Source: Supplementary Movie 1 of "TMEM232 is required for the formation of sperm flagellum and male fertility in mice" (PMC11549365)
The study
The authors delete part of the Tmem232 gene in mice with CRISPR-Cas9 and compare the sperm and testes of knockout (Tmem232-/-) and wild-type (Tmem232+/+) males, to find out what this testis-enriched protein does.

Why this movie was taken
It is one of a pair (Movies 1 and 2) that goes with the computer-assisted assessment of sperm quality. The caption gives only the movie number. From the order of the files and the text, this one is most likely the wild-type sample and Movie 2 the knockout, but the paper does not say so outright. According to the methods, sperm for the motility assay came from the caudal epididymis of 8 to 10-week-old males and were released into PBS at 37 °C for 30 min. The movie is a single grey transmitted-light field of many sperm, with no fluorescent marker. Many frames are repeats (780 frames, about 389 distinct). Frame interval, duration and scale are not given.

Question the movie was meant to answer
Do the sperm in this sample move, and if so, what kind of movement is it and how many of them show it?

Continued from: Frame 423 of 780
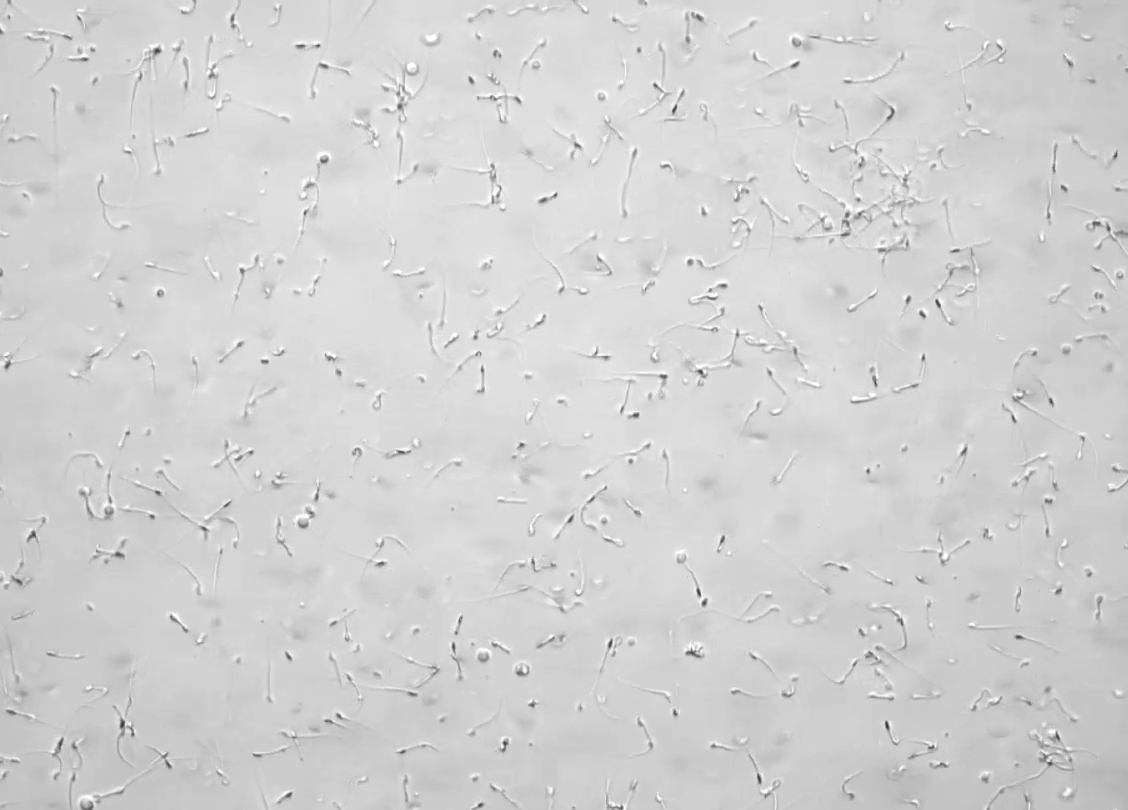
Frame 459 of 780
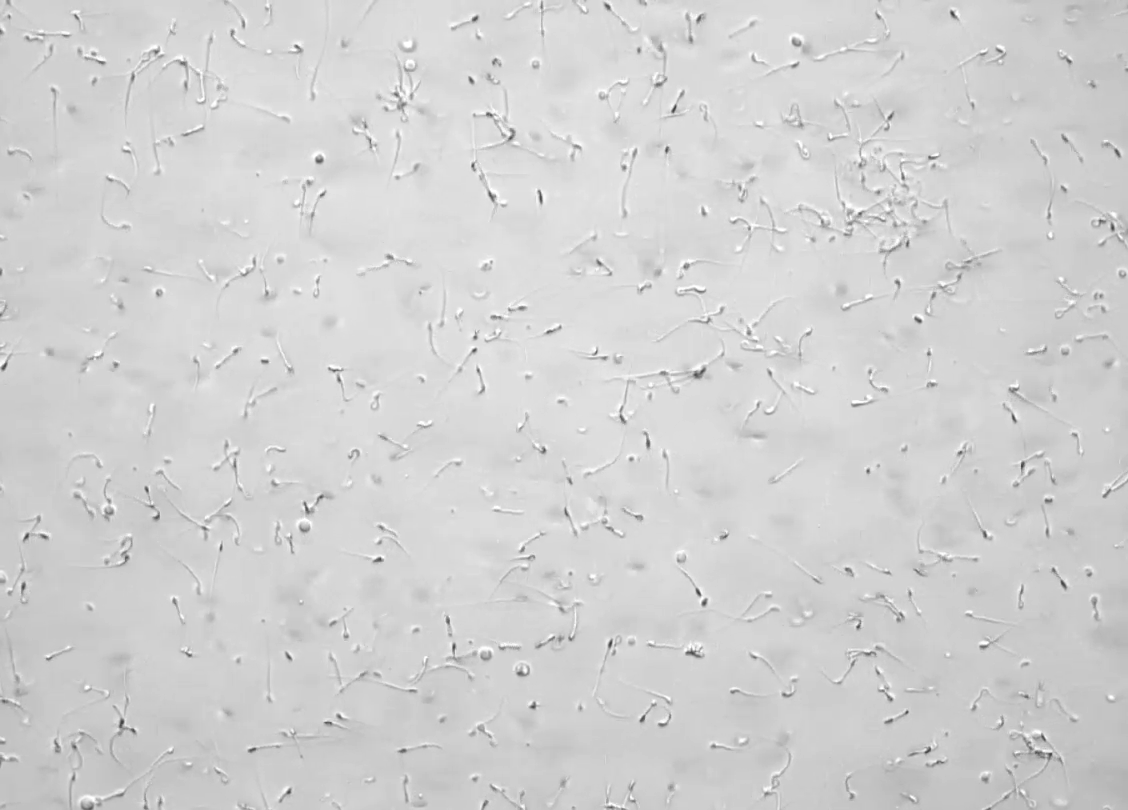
The sperm keep beating, and the central clump shows active flagella reorganising without net travel. Its compact knot of heads and loops draws out alongside a nearly horizontal sperm, then ends as a long bundle with one tail curving upward. Loose contacts probably let individual beats slide cells past one another, though new arrivals could add to the bundle.

To its upper left, the formerly hooked sperm, now short and slanted, foreshortens, swings upright and then holds that pose, consistent with a tethered cell turning through depth before it is pinned or pauses. The straight-tailed sperm nearby stays unchanged even when other sperm overlap it from midway. It is therefore probably firmly stuck, or at another depth; its stillness does not establish death.

Most of the lower round bodies barely move, so drift is at most slow and local, not the field-wide creep my last note might imply. Elsewhere, bending continues without clear slowing, and the typical moving head or bend shifts by only about a tenth of a visible sperm length.

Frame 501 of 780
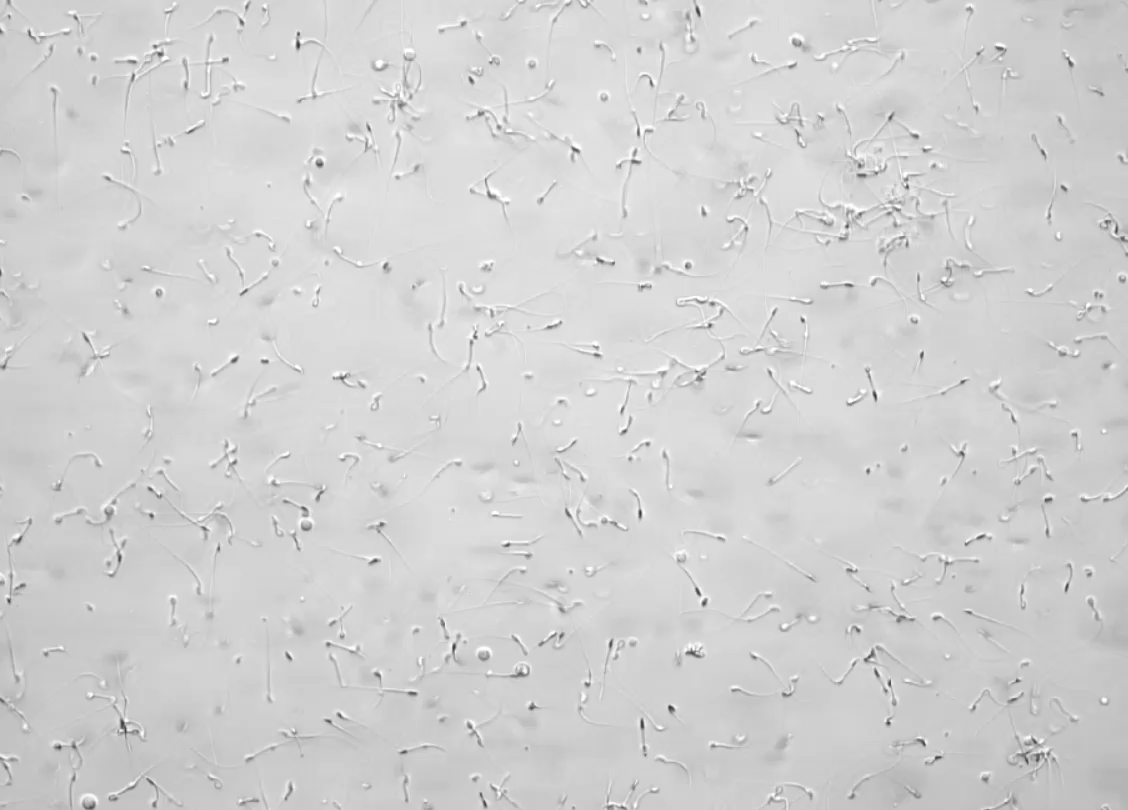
The sperm keep beating, and the central bundle shows that loosely attached flagella can stay gathered for a while and then come apart. Its knot of heads stays compact for most of the interval, then loosens late and opens into separate loops at the end. Continued beating has probably worked the contacts loose, although a newly arrived cell could add loops.

To the right of the bundle, below the large tangle, a hooked sperm keeps roughly the same place while its bend opens, tightens and changes again, as expected of an active, tethered axoneme. Above the bundle, the long straight-tailed upright sperm barely changes while other cells repeatedly fold against it, so their contact does not free it.

The two round bodies at the star-shaped clump move from stacked to side by side in one early step, then shift little. Thin tails from the clump reach each body in several frames, so the bodies are probably stuck to beating tails and swing with them, which fits better than the steady creep I described there. Most moving cells elsewhere gain little ground.

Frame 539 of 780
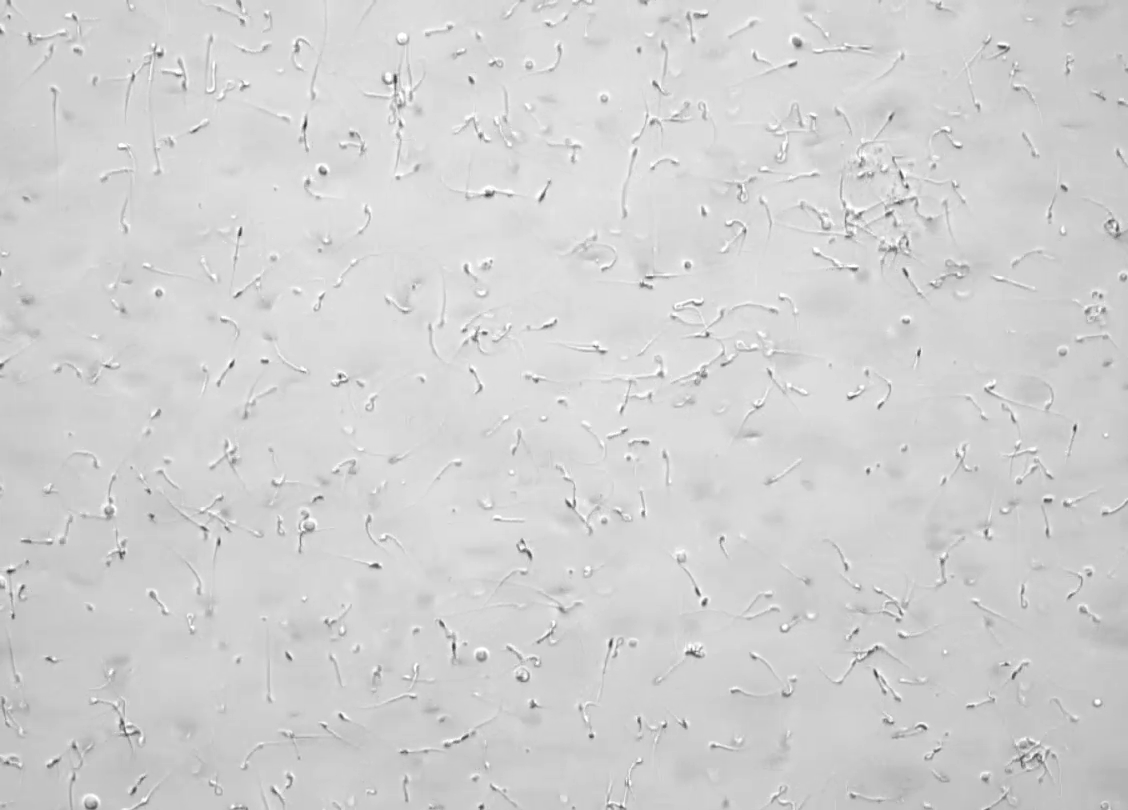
The sperm keep beating, and the star-shaped clump gives the clearest sign of the force its tails exert. Its arms spread, swing and then gather into a narrow upright bundle. Of its two round bodies, one moves steadily away from the knot over the interval, while the other, joined to the clump by a thin tail, swings to and fro and drops against the knot at the end. A uniform current could not do this, so it supports dragging and pushing by attached flagella, although slow drift could add to the first body's path.

Near the long upright sperm, the J-shaped sperm, by now folded tight, unfolds about midway into a wide arch and then keeps nearly that curve. A bend that looked fixed was therefore not permanent; its axoneme has probably resumed bending, or a contact holding the tail has let go.

In the central bundle, another sperm comes to lie against a hairpin tail. Its tail is nearly straight at first, then bows while the hairpin holds its shape, so the newcomer probably still has a working axoneme.

The hooked sperm below the large tangle changes little, as if paused or held, and the straight-tailed one stays still.

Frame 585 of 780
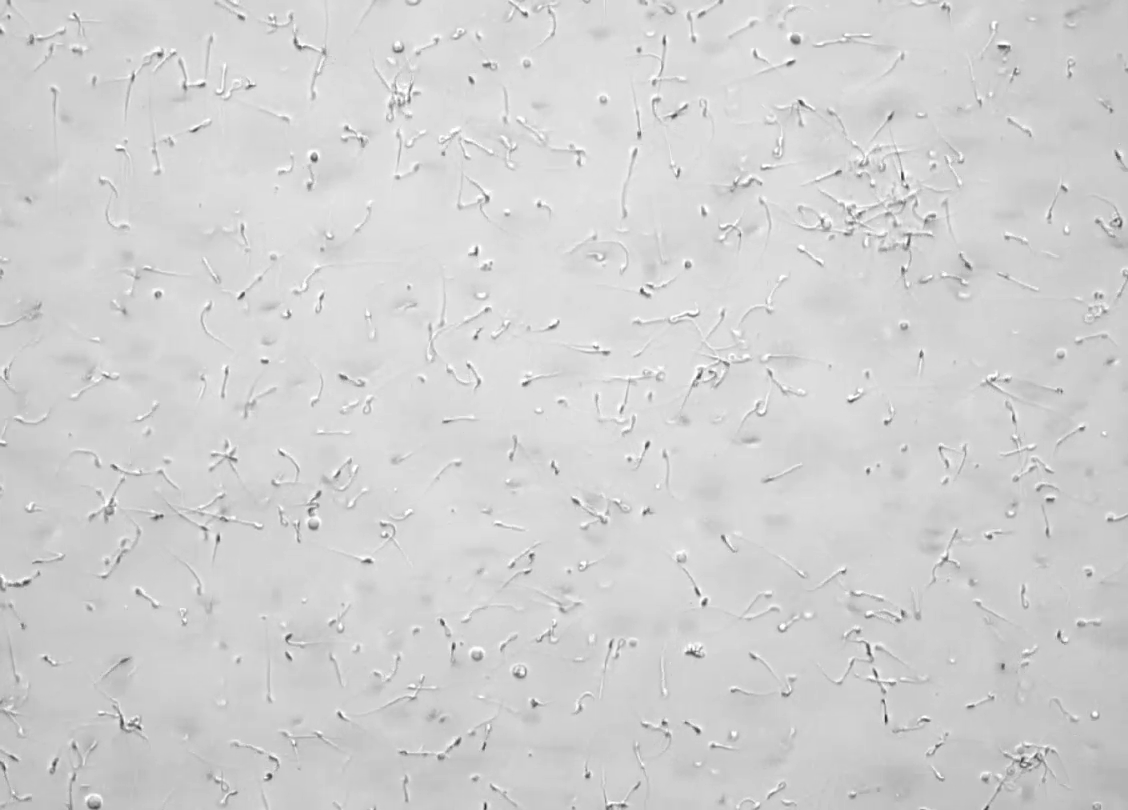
The sperm keep beating, and the arched sperm beside the long upright one slowly opens further. It stays in place throughout, its curve widening and its head swinging downward, so a tail that was folded tight goes on relaxing or bending while its far end remains held.

Between the star-shaped clump and the faint upright pair farther down, one cell stays near the same spot while its tail rises from almost level into an arch, then into a steep fold. Nearby static tails keep their shape, so this is probably a working axoneme acting around an attachment. Lower down, beside the faint upright pair, a short straight sperm holds its pose through most of the interval, then an arch appears across it. An overlapping neighbour is the likely cause, although the cell may also have bent.

The central bundle gathers again into a knot, and the star-shaped clump shortens from its upright bundle, so neither arrangement is permanent. Most moving cells still end within about an eighth of a visible sperm length of where they started, without clear slowing.

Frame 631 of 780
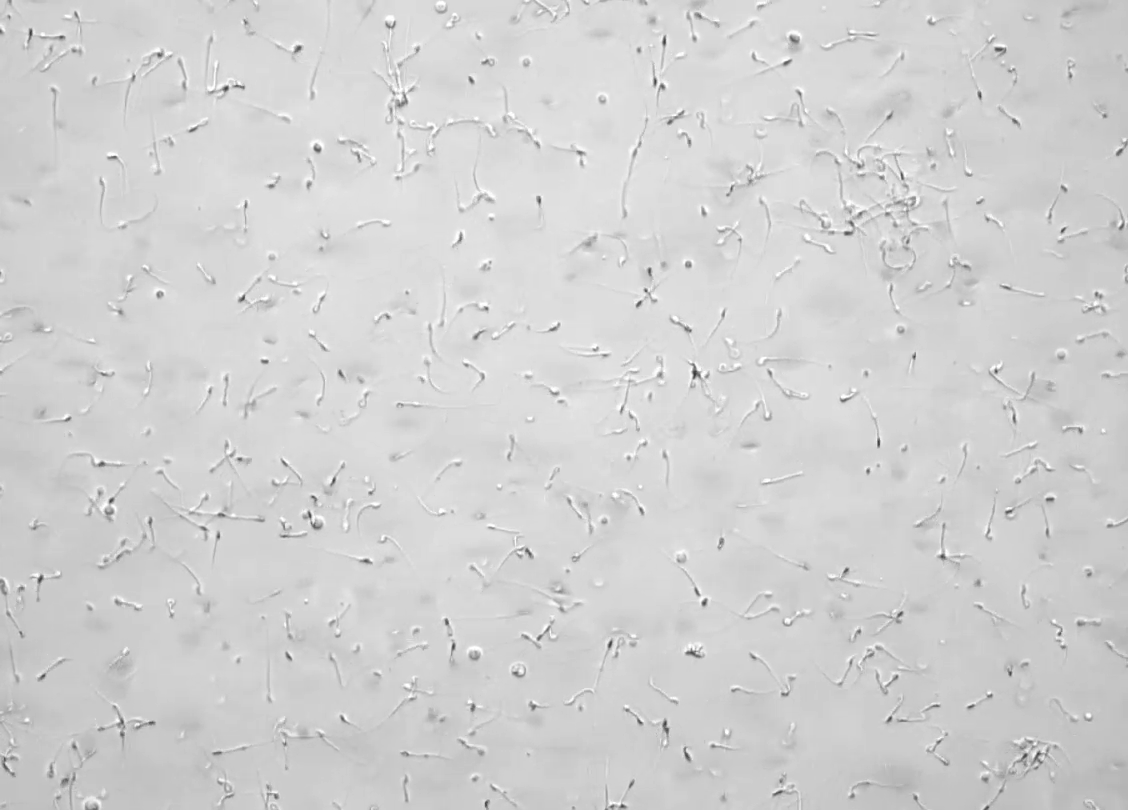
The sperm keep beating, and their swimming now enlarges a small knot. Between the long upright sperm and the central bundle, a slanted cell already touches a short one, and about midway a third swings in from just below and joins them, so that by the end several tails radiate from a dark meeting point. A round body just above stays put, so bulk flow probably did not gather them. Swimming more likely brought the newcomer into contact, and surface stickiness or an attachment to the glass holds them.

Below the star-shaped clump, the V-shaped group works around an almost fixed base: one long tail bows, straightens, folds back and bows again. Such repeated reversal favours an active, tethered axoneme over a single push from a passing neighbour.

The central bundle spreads, then draws some of its cells into a dark knot. The hairpin sperm beside it tilts steeply as the knot tightens, its thin tail running into the knot, so it is probably being pulled. The long upright sperm does not change. Most moving cells elsewhere gain little ground, without clear slowing.

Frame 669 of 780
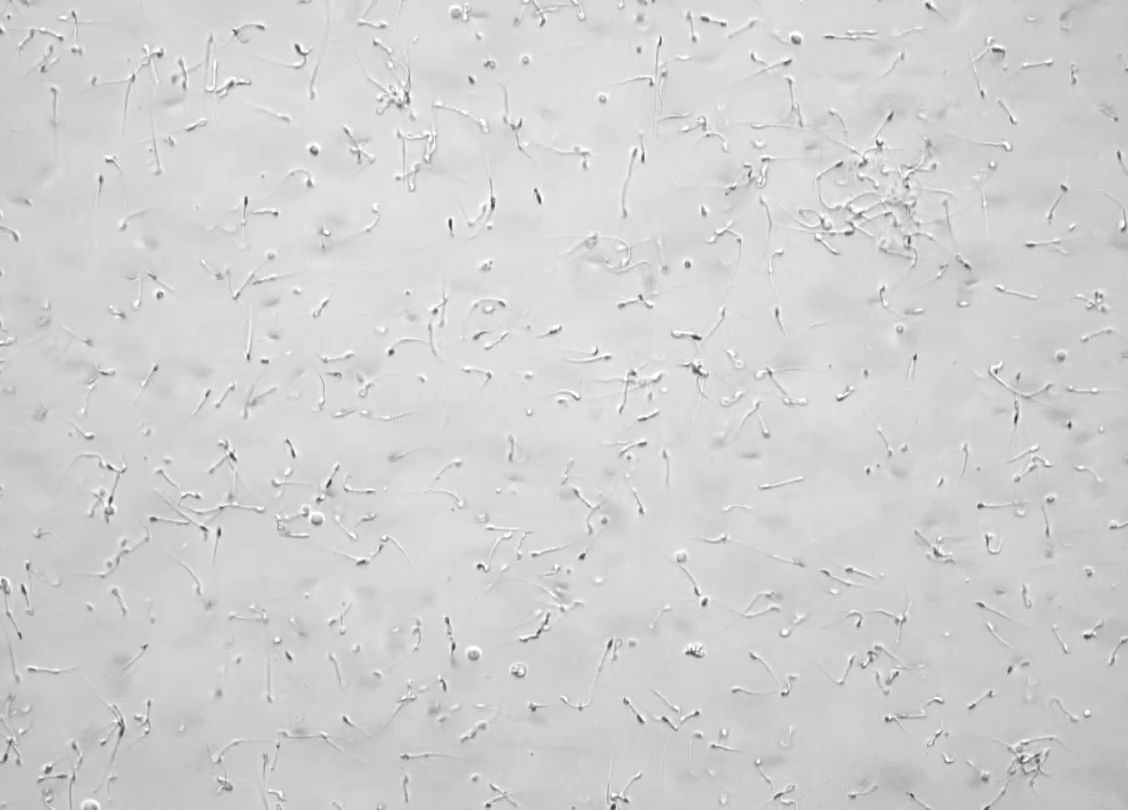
The sperm keep beating, and the new knot loses one member but not the rest. Its upper cell bends over, reaches away and has left the meeting point by the end, while the others stay joined there and one of them keeps flexing about the contact. The round body just above has not moved, so flow did not pull the cell off. Its own beating probably broke a weak contact that still holds its neighbours. The central bundle also keeps its dark knot but loses some spread tails.

Left of the V-shaped group, a sperm pivots from nearly level to steep in successive small steps about a bead-like swelling partway along its tail that moves little, and then hooks its upper end. This suggests weak or partly blocked thrust about an attachment, much gentler than the repeated refolding of the V-shaped group.

The long upright pair to the left of the central bundle, two sperm with heads side by side, holds its shape as several cells come up against it. Most moving cells elsewhere shift by only about a tenth of a visible sperm length, without clear slowing.

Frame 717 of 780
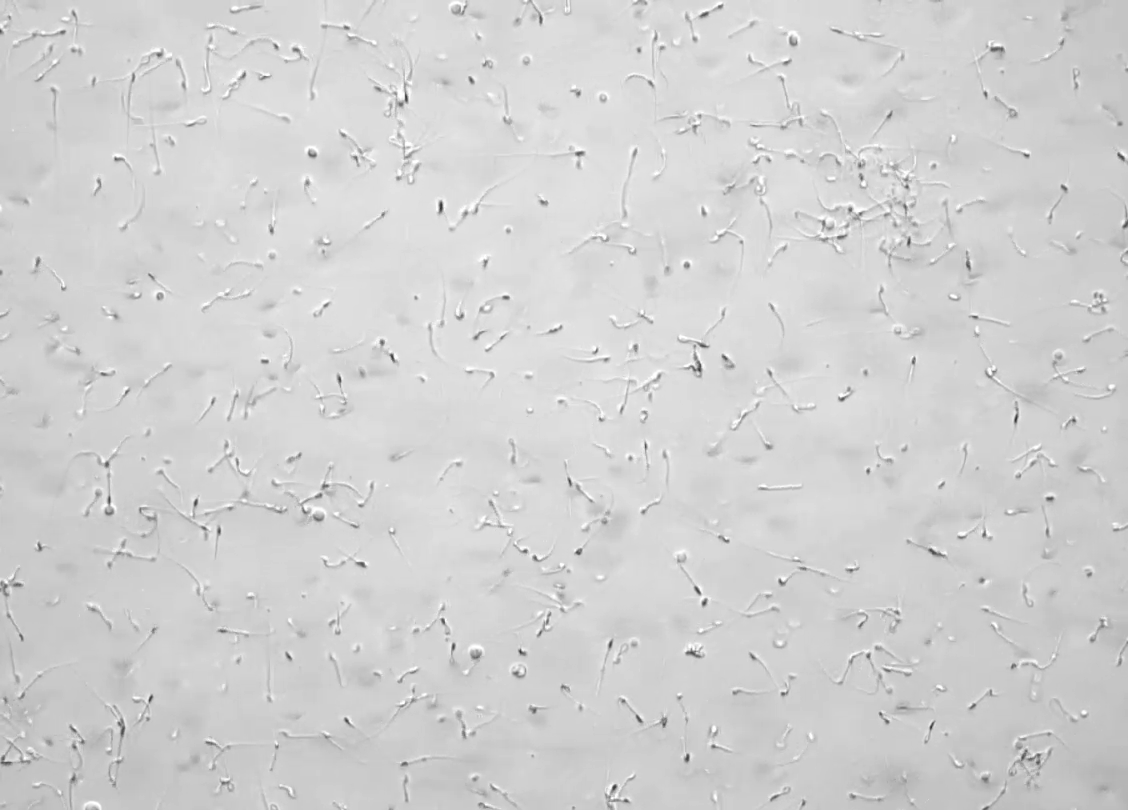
The sperm keep beating, and another loose gathering forms and breaks up, to the lower left of the long upright pair. Several cells meet there, fold into a dark knot midway, stretch sideways, and end as two separate groups. The upright pair beside them does not change, so a current is unlikely to explain this. The cells were probably brought together by chance swimming and pulled apart by their own beats.

Above that spot, a sperm stays curved for most of the interval, then extends into a straight slant in the last two views, its upper end near the same place. This is probably a tethered axoneme unbending, perhaps then pausing.

By contrast, a short, rigid sperm below and to the left of the large tangle tilts a few degrees without bending. This continues a slow turn of roughly 45 degrees since about frame 421, during which its shaft has stayed straight. It is probably loosely attached and nudged or drifting passively, so its turn is no evidence of a working motor.

The central knot persists. Most moving cells still bend or swing near their places, with no clear slowing.

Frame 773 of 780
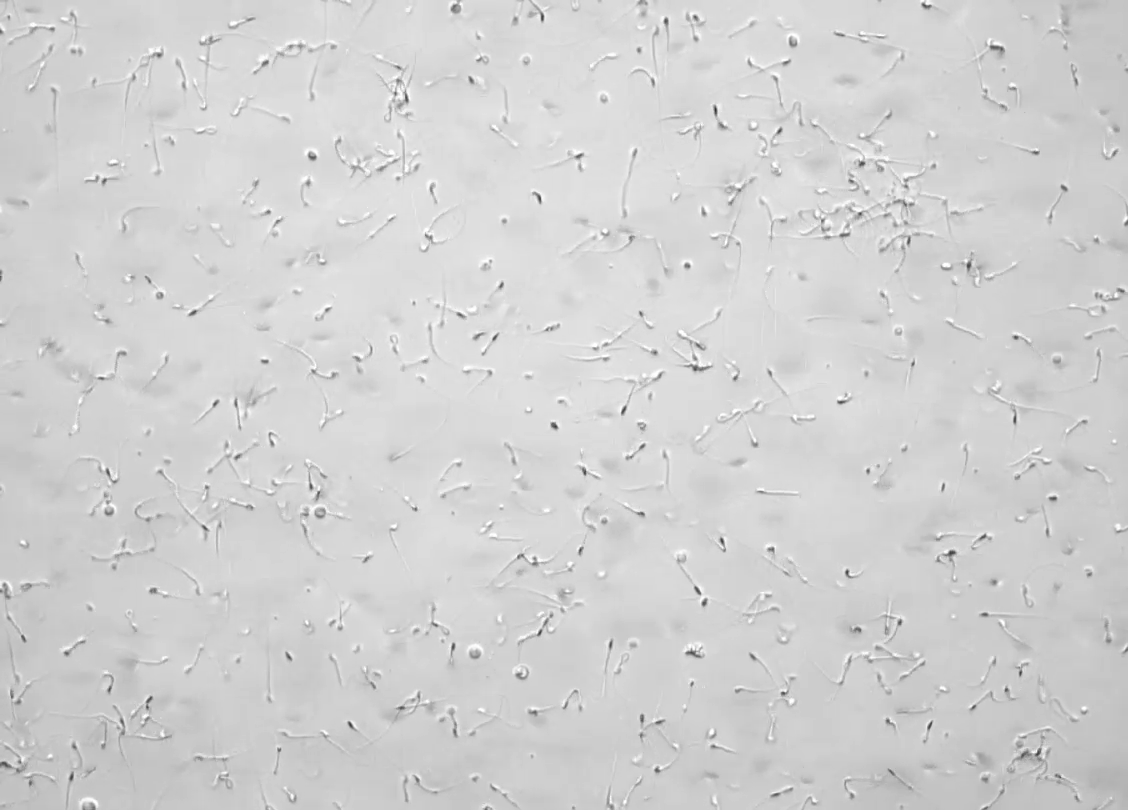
The sperm are still beating as the movie nears its end, and the held clumps keep refolding rather than settling. Around the large round body low on the left, the spread chain of cells draws into a dark knot early on, shifts its arms several times, and ends as an upright hook with a tail trailing below. The body hardly moves, so beating flagella are probably reworking loose contacts at an anchor. Farther up, to the left of the long upright pair, an angled sperm, or two touching end to end, raises its upper part in small steps about a nearly fixed lower end, as a tethered axoneme would.

Just below, a faint upright sperm and a crossed pair stay unchanged, and so does the long upright pair, so flow is not bending everything.

Overall, this sample holds many motile sperm and a static minority that may be dead or stuck. About six in ten of the features that can be followed keep moving, as at the start, but the typical one ends about an eighth of a visible sperm length from where it began. Most of this motility is therefore non-progressive, and circling or hyperactivation is not established. That fits a working motor and a probable wild type.

